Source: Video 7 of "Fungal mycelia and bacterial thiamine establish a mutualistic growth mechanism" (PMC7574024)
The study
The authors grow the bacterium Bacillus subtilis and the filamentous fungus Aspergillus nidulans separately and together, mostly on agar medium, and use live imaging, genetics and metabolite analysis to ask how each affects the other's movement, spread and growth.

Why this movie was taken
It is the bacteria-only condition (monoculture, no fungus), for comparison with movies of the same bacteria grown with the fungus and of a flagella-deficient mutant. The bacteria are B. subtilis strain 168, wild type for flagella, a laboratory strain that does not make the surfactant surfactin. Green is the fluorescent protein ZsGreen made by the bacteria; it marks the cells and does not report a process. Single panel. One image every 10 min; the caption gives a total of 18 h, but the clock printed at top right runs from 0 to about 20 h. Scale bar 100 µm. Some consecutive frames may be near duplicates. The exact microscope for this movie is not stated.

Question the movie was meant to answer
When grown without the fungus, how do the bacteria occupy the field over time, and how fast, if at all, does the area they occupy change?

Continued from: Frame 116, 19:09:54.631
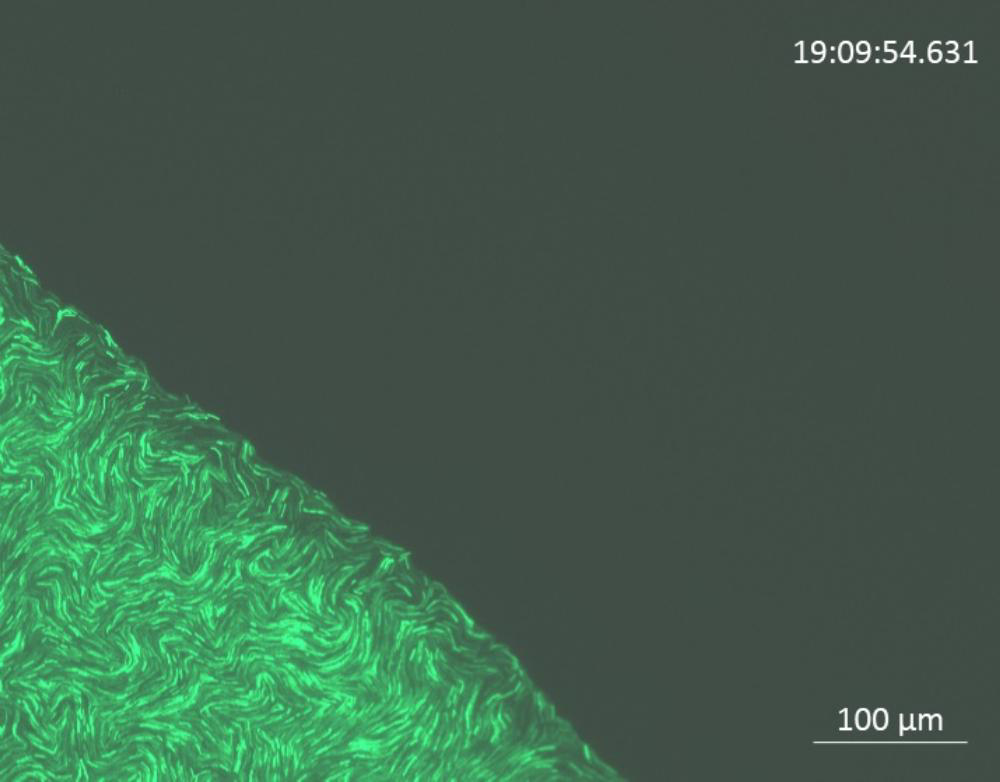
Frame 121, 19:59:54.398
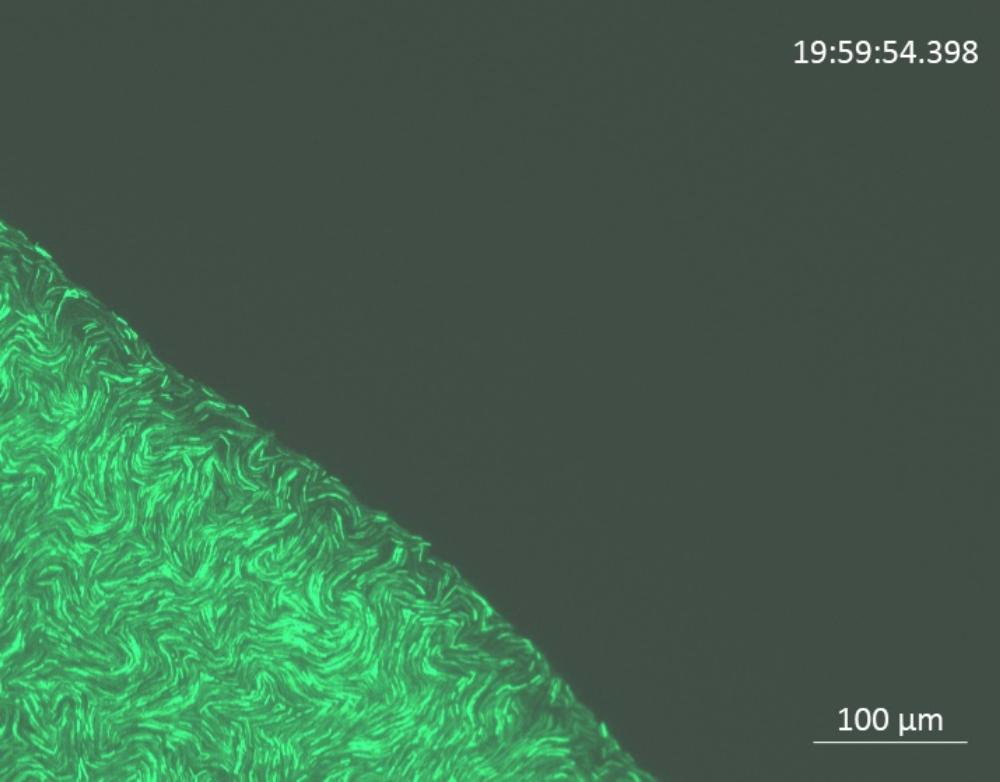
The sheet is still spreading by growth in a peripheral band. The margin gained about 12-16 µm in 50 min (0.25-0.3 µm/min), at or slightly below its earlier pace. Folds 30-40 µm behind the previous edge still moved outward by about 5 µm, a third of the advance, and only those deeper than about 60 µm stayed fixed. The band that supplies the advance has therefore kept its width while travelling with the edge, as expected if distance from fresh agar, or friction against it, sets where growth can push outward.

Identifiable bright rods rode outward with the edge, but slid along it by different amounts and even in opposite directions. Two such groups separated from about 120 to 140 µm, with dimmer cells filling between them. This suggests local insertion of growing cells rather than swimming, with fast-growing cells perhaps diluting ZsGreen; brightness alone cannot prove that.

After 20 h the bacteria hold only about a quarter of the field, as one continuous sheet with no detached cells ahead. Without hyphae, expansion here is slow, contiguous and roughly linear, though the flagella's contribution needs the mutant comparison.

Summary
*B. subtilis* 168 spread here by growth of attached cells, in three stages. From 0 to about 4 h, scattered founders stayed where they landed and barely grew, while a bright subset remained arrested. From about 4 to 12 h, the faint founders elongated into anchored threads, probably chains of unseparated daughters, the fastest doubling in roughly 70 min. The threads buckled, folded and began to join, while from about 8 h a packed raft pushed in from the field edge. From about 12:20 that raft became a broad sheet. Its rods streamed forward together, crossed the gaps between lineages at about 1 µm/min (briefly near 1.5) and engulfed the chains, absorbing the last projecting ones by 18 h.

From then to 20 h, one nearly smooth margin advanced steadily. Outward movement faded with depth and vanished about 60 µm behind the edge. Growth in that band, each rod pushed by those behind it, probably drives this late spread; crowding, friction and nutrient shortage may hold the interior still. No cell visibly swam, but 10-min sampling could miss brief movement.

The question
Without the fungus, the bacteria changed from separate anchored founders (0 to 06:49) to patchy chains (11:49) to one continuous sheet (17:59, 19:59). Occupied area was tiny at first, rose sharply from about 3% to 12% of the field between 12 and 14:20 as the sheet filled the gaps, then grew steadily. From 17:59 to 19:59 it rose from about one fifth to one quarter of the field, as the margin gained about 35 µm (0.3 µm/min). No detached cells appeared ahead.

The movie answers how they occupy the field clearly, and how fast only partly: it follows one field, and much of the sheet originated outside it. It cannot exclude a flagellar contribution.

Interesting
1. The brightest founders kept their length for hours while faint neighbours grew, and moved only when growing cells shoved them. They could be dormant, injured or dead cells retaining stable ZsGreen. I am confident of the arrest, unsure of its cause. Viability dye, a spore-stage reporter and single-cell tracking would separate these.

2. The hooked chain's apex stayed in place while a bright segment slid along its free arm back into the sheet. In surfactin-producing strains such loops push outward, and surfactin is thought to reduce friction (PMC4403855); lacking it may pin them here. The sliding is clear, the role of surfactin a guess. Adding surfactin, or restoring its production, would test it.

3. Deep folds kept their place for the last two hours while the margin moved. The sheet's interior brightened most between about 14:20 and 16:30, just after the forward stream died down, and ended about twice as bright as the rim. Growth blocked sideways may have turned upward. I am fairly confident of the immobility, less of layering. Confocal depth imaging, faster velocity mapping and varied nutrient or agar stiffness would test this.

